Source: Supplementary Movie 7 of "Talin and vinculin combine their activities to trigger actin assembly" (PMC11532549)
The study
The authors use purified talin and vinculin mutants that bind each other constitutively, mimicking stretched talin and activated vinculin, and test how these proteins and their complex act on actin filaments, in vitro and in cells.

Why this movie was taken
It is one of several three-colour TIRF movies following talin, vinculin and actin together at single filaments. No cells are present. Pre-mixed talin TΔ1ΔAI (10 nM, 78% Alexa594-labelled; autoinhibitory region deleted, one vinculin-binding site exposed) and vinculin V1ab4 (50 nM, 18% Alexa647-labelled; head-tail contacts disrupted by point mutations) were immobilised non-specifically on PLL-PEG-coated glass, then 0.8 µM actin (5% Alexa488-labelled) was added. Four panels, left to right: talin, vinculin, actin (each in greyscale), and merge (talin red, vinculin cyan, actin green). The printed clock runs from 0 to 1170 s over 40 frames, about 30 s apart if evenly spaced. A scale bar is shown, but its length is not stated.

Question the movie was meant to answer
How do the length and position of the actin signal change over time, if at all, and where are the talin and vinculin signals relative to it?

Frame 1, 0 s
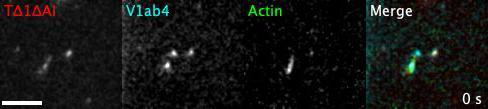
Talin and vinculin are the adhesion proteins that connect integrins to actin. In cells, talin is autoinhibited until it is recruited, and pulling on its rod unfolds helical bundles to expose vinculin-binding helices. Vinculin's head docks there, freeing its tail to bind actin. Here mutations stand in for force and activation, so the two can form a complex without tension. The test is what that surface-held complex does to a filament: merely bind its side, nucleate it, or hold or block one end. At 0.8 µM, actin is above the known critical concentration of a free barbed end, so a filament with that end available should elongate.

At clock zero, actin is already assembled into one short rod, so its birth was missed. Talin forms an elongated signal along much the same stretch, while vinculin sits as one punctum over the rod's brighter part and another at or just beyond its opposite end. Nearby, talin and vinculin coincide in a separate punctum with only faint actin, probably a complex carrying little or no filament. Since only 18% of vinculin is labelled, talin without vinculin signal may still be complexed. Neither filament polarity nor which end will grow can be read yet.

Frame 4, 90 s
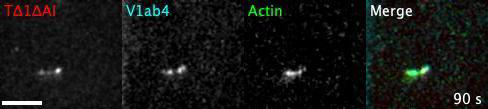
The filament swings on a loose attachment while a talin–vinculin complex joins one end. Over 90 s the actin tilts from steep to nearly flat, so it cannot be pinned along its whole length; a lone talin punctum elsewhere on the surface stays put, so this is motion of the filament itself. The separate talin–vinculin punctum drifts steadily toward the end marked by vinculin, sits beside that punctum at 60 s, and by 90 s the two form one bright spot where actin is now visible too. Talin is brightest there and weaker at two sites along the rest of the filament. A second vinculin spot, about as bright as the first, lies inward from the opposite end, which itself carries only weak vinculin.

Thermal motion about weak surface contacts probably brings them together, and the actin-binding sites on talin and vinculin could then hold the complex there. An unseen stretch of filament linking them from the start is also possible, so my earlier reading of a punctum with little or no filament is less secure.

Actin lengthens slightly at most, and part of that may be tilt into the TIRF field or the added complex's own actin. It is too early to call an end blocked.

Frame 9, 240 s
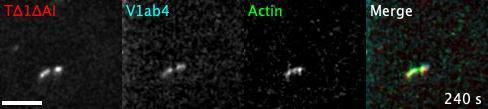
The filament holds its length while talin–vinculin complexes occupy its ends and its side. From 90 to 240 s actin spans about the same short distance, a little over half a scale bar, although it pivots steeper by 150 s and flattens again by 240 s. Neither end stays fixed, so the surface tether is still loose.

Talin over the initially weaker half is brighter from 150 s, both at that end and at a site between the ends. More talin may have bound there, or that half may sit deeper in the TIRF field. Vinculin's two strong spots lie at the end that gained the complex and beside the middle talin site, with weaker signal at the opposite end, so the complex probably also holds the filament's side.

In other assays, a free barbed end at 0.8 µM actin adds roughly 8 subunits per second, about 3 µm over this interval. The bar's length is unstated, but growth on that scale should show, so the barbed end is probably blocked, with growth out of the TIRF field less likely. With complexes at both ends, which one is barbed remains unknown. The bend at 90 and 240 s is sharp for so short a filament, perhaps a flexible join between two actin pieces.

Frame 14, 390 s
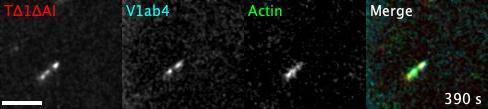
The filament still does not elongate, while talin and vinculin occupy several sites along it. From 240 to 390 s actin spans the same short length, though a free barbed end would have added about another 3 µm. This strengthens the case for a blocked barbed end. The pointed end says little, since at 0.8 µM it should barely grow anyway.

Talin's middle and outer sites now separate into distinct spots, so talin clearly sits at both ends and once between them. Vinculin is on average strongest toward the end that gained the complex, with a second spot set inward beside the middle talin and only weak vinculin at the other end. Complexes therefore probably bind the filament's side as well, so position alone cannot identify the blocking one.

By 270 s the bend has straightened, and the filament then pivots only slightly. Additional side or surface contacts may be steadying it, which leaves the flexible join unproven.

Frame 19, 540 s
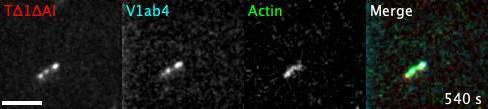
The complexes stay bound and the filament stays short, now for nine minutes, in which a free barbed end would have added more than 10 µm. From 390 to 540 s the three talin spots keep nearly the same spacing as the filament pivots slightly, so talin appears to ride with the actin as stable side and end contacts. These spots also act as reference marks: no actin extends progressively past either outer talin spot, and none is inserted between them. This favours a persistently blocked barbed end, though not which end it is.

Vinculin remains strongest at the end that gained the complex. Its inward spot lies close to the middle talin spot, so that pair is probably a side-bound complex, while the opposite end keeps talin with weak, fluctuating vinculin. With few vinculins labelled, that end may still carry complex.

A slight bend comes and goes, so the earlier straightening was not lasting. A flexible join is possible again, but unproven.

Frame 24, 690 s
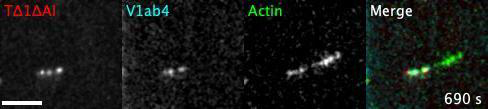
The filament has switched from holding to elongating, which suggests its barbed end escaped the block. Faint actin appears just past the end that gained the complex at 570 s, then lengthens outward until it exceeds the original decorated stretch. The pause near 630 to 660 s could be the tip bending out of the TIRF field. A pointed end should barely grow here, so this end is probably the barbed one, and my "persistently blocked" reading becomes a long but reversible block.

The three talin spots keep their spacing and none travels with the tip. Vinculin also stays on the old stretch, though it is weaker and fluctuating at the growing end. The complex has therefore probably let go of the terminus while still holding the filament's side, leaving bare new actin. Subunit insertion at the stationary complex is not excluded. The dim gap beside it is probably filament arching off the surface, but a separate filament joining there remains possible.

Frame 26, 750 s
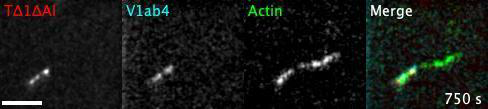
The filament keeps elongating, and it behaves as one flexible polymer carrying its complexes along on the older stretch. The outer tip stays near the same surface site from 690 to 750 s while the decorated stretch slides back and tilts. The bare stretch between them therefore lengthens by a little under 0.3 scale bar, most of it after 720 s. At 720 s faint actin nearly fills the gap and the two stretches line up, then a bend returns there. This favours filament arching off the surface over a chance neighbour.

Talin's three spots keep their spacing. Vinculin brightens again at the growth-side end but stays somewhat below its average level during the block, so part of its weakening was fluctuation and a partial loss remains possible.

The backward slide could mean subunits inserting at the complex against a snagged tip. However, a bright actin patch stays at roughly constant distance from the outer talin spot while fainter actin extends beyond it. That tentatively supports addition at a free distal barbed end, with side-bound complexes not stopping it.

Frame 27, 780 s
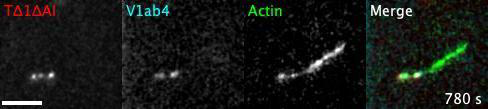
The filament keeps elongating beyond the decorated stretch, adding roughly one-sixth of a scale bar in 30 s. The older stretch swings nearly flat, yet the distance from its growth-side talin spot to the far actin tip still increases, so reorientation alone doesn't explain the gain, though straightening or flattening into the TIRF field may contribute a little.

The bright actin patches stay at about the same distance from that talin spot, or slightly nearer, while the tip moves away. Insertion at the complex should push them outward, so addition at a free distal barbed end is better supported. The fainter junction has narrowed and the new actin now forms one nearly straight, almost continuous line, strengthening the single-filament reading.

Talin keeps its three spots, and vinculin stays with the middle and growth-side ones. Neither visibly decorates the new actin, perhaps because few free complexes remain available, so the complex probably holds the older filament's side without capping its growing end.

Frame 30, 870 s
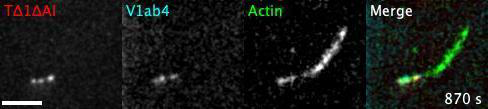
The filament keeps growing from its undecorated end, while the talin–vinculin complexes stay on the older stretch. Measured along the filament from the growth-side talin spot, the far tip gains roughly 0.4 scale bar between 780 and 870 s. The apparent pause at 810 s is probably bending or tilt, because at 840 s the filament lies straight and reveals the added length. The brightest actin patches hold their distance from talin while the tip recedes, again favouring distal addition over insertion at the complex. Actin does not grow past the opposite talin spot, as expected for a pointed end.

At 840 s old and new actin form one straight line, then curve again by 870 s, making a chance neighbour unlikely. The junction stays dim even when straight, so my arching explanation is weakened; sparse labelling or bleaching could contribute.

Talin keeps its three-spot spacing. Vinculin blurs at 840 s, then returns at the inward site but is weaker beside the growth-side spot, where talin stays bright. Neither protein visibly spreads onto new actin, consistent with retained side-binding and an uncapped barbed end.

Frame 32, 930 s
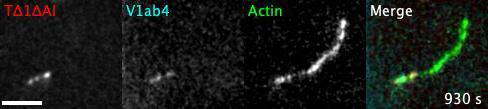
The filament keeps elongating at its undecorated end, while the talin–vinculin complexes stay on the older stretch. Measured along the curve from the growth-side talin spot, the far tip gains roughly 0.2 to 0.25 scale bar from 870 to 930 s, close to the earlier average. Most of the gain appears by 900 s. The distal filament then bends, so the slower second step is within the uncertainty of tilt and tracing, and does not show a renewed block. A free barbed end at this actin concentration would add about 1.3 µm per minute, which would match if the bar were near 5 µm, a length I am only guessing.

The bright actin nearest the junction does not move away from talin, again favouring distal addition. The bending shows the new actin is only loosely held by the surface.

Talin's spots keep their spacing. Vinculin beside the growth-side spot is now at about half its level during the block, and the inward one is down less. Talin at the growth-side spot has not dimmed, so a rise out of the TIRF field is unlikely there; bleaching or partial loss of vinculin remains.

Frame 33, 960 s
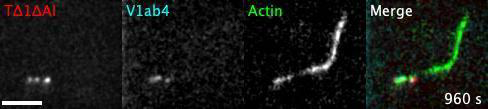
The filament keeps elongating at its undecorated end while talin and vinculin stay with the older stretch. Along the curve from the growth-side talin spot, actin gains roughly 0.2 to 0.3 scale bar in 30 s, though the new tip is faint and the bend makes the estimate loose. Growth has therefore not visibly stalled, which supports attributing the earlier slow step to tilt and tracing.

The filament also changes shape: its far part straightens while a tighter bend forms nearer the junction. Thermal motion against a weak surface contact probably produces this. The first bright actin beyond the junction stays at about the same distance from talin, again favouring distal addition over insertion at the complex.

Talin keeps its three spots, now sharply resolved. Vinculin persists on the inward site but is fainter still near the growth-side one, where talin remains bright, so that dimming has not reversed. Neither protein visibly follows the tip, consistent with retained side-binding and a barbed end that remains uncapped.

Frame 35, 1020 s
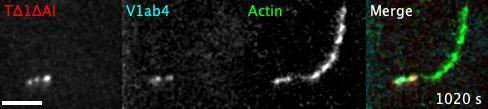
The filament still elongates from its free distal end, but more slowly, while the talin–vinculin complexes remain on the older stretch. Along the curve from the growth-side talin spot to the tip, actin gains about 0.15 scale bar in 60 s, roughly half the average of 0.3 per minute since growth began. The previous large step may have included some recovery from tilt, so a true slowing is not yet secure.

The tight bend relaxes into a broad arc by 1020 s, as expected of a thermally fluctuating filament with few surface contacts. Its bright actin patches keep nearly the same distance from talin through this change of shape, so they act as fixed marks on the polymer. New subunits are being added beyond them rather than at the complex.

Talin's three spots hold their spacing while that stretch pivots slightly. Vinculin brightens a little beside the growth-side spot, yet stays weaker than the inward one and at about half its level during the block, so some loss or bleaching there has lasted. Neither protein appears on the new actin.

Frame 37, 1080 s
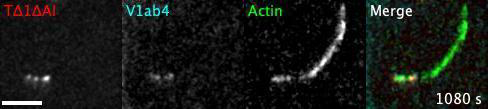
The filament shows no measurable elongation over this minute, so its barbed end has probably paused. Growth at the average rate should have added about 0.3 scale bar, yet the length along the curve stays near 2.5 bars at 1020, 1050 and 1080 s, and the broad arc straightens slightly instead of hiding extra length in a curve. The last stretch is dimmer at 1080 s, so the newest actin could instead be tilting out of the TIRF field. Neither talin nor vinculin appears at the tip, so nothing here shows the complex capping it again.

The first bright actin patch shifts only slightly toward the complex, probably as the dim junction flexes, so subunits are still not visibly inserted there. The older stretch pivots to lie flat, carrying talin's three spots at the same spacing. Vinculin stays beside the inward and growth-side talin spots. The inward one dims by 1080 s, while the growth-side one holds at about half its level during the block.

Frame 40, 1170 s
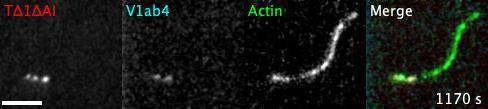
The filament has stopped elongating measurably, although it still bends freely. From 1080 to 1170 s, its length along the curve from the growth-side talin spot to the tip stays about 2.5 scale bars. The average rate during growth, about 0.3 per minute, would have added nearly half a bar. The tip is visible at 1170 s, and the filament reshapes from arc to nearly straight to S-shaped with little length gain, so tilt out of the TIRF field is an unlikely explanation. A barbed-end pause of about 150 s, counting the previous minute, is more likely.

No talin or vinculin appears at the tip. However, 22% of talin and 82% of vinculin are unlabelled, so recapping by a dark complex is possible; a surface snag could also explain it, and occasional barbed-end pauses occur on filaments held by other side-binding proteins (PMC4375888).

Talin's three spots keep their spacing and vinculin remains beside two of them, dimmer at the growth-side one than during the block. Across the movie, then, the complex stays on the original stretch through a long block, release and one-ended growth, so side-binding outlasts any end block.

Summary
Talin and vinculin link adhesions to actin; here, mutations replace the force and activation that normally let them bind each other, and their surface-held complex meets growing actin. At 0 s a short filament already carries talin and vinculin. By 90 s another complex joins one end. The filament pivots but stays short through 540 s, although a free barbed end at 0.8 µM actin should have added over 10 µm. Its barbed end was therefore probably blocked. From about 570 s actin elongates past the end that gained the complex at about 0.3 scale bar per minute, reaching roughly 1.5 bars beyond the growth-side talin spot by 780 s and about 2.5 by 1020 s, with no measurable gain afterwards. Three talin spots keep their spacing on the older stretch, with vinculin strongest beside two. Vinculin at the growth-side spot fades to about half during growth while talin there does not. Bright actin marks stay near-constant distances from talin while the tip recedes, so subunits add at a free distal end, probably the barbed one. The complex thus probably blocked growth reversibly, then stayed bound to the filament's side.

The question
The movie answers the question clearly for this filament's length and signal positions. Actin stays short from 0 to 540 s (compare 90 and 390 s), then lengthens in one direction from about 570 s (780, 960 s), ending as a long, flexible filament (1170 s). Talin and vinculin lie along the short filament's side and ends before growth, then remain on that older stretch at the base of the new actin; neither visibly decorates the new actin or follows the tip. The mechanism is answered only partly: polarity is inferred, the birth was missed, dark molecules are possible, and one filament without an actin-only control cannot prove capping or nucleation. In a companion movie with the same proteins, a filament held at one end by a complex also keeps its length for over six minutes, which fits capping.

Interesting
1. Growth starts without visible loss of talin: its spot at the release site persists undimmed. Vinculin there, steady during the block, fades by about half once growth begins, against about a quarter at the inward site and none at the opposite end. Vinculin may be partly leaving the end while talin and the remaining vinculin keep side contacts. Low to moderate confidence, because vinculin beside steady talin also fades by half in a companion movie where the complex keeps its filament, as bleaching would do. Measure block durations and both intensities across many filaments, with fully labelled proteins, bleaching controls and mutants lacking individual actin-binding sites.

2. The junction beside the growth-side complex stays dim, even when the filament lies straight. It could be sparsely labelled actin, a stretch held off the surface, or a join with another filament. The length trace runs back to almost nothing beyond the complex near the onset, so a join with an already long filament is unlikely. Low confidence; vary actin labelling, add a second actin colour during growth to detect annealing, and measure height.

3. Growth stops after about 1020 s while the filament still bends. The barbed end could be recapped by unlabelled complex, snagged, or in one of the occasional barbed-end pauses seen with other side-binding proteins (PMC4375888). Moderate confidence that growth stopped, low for the cause; compare actin-only filaments of the same age, label the proteins more completely, and wash in fresh actin without them.

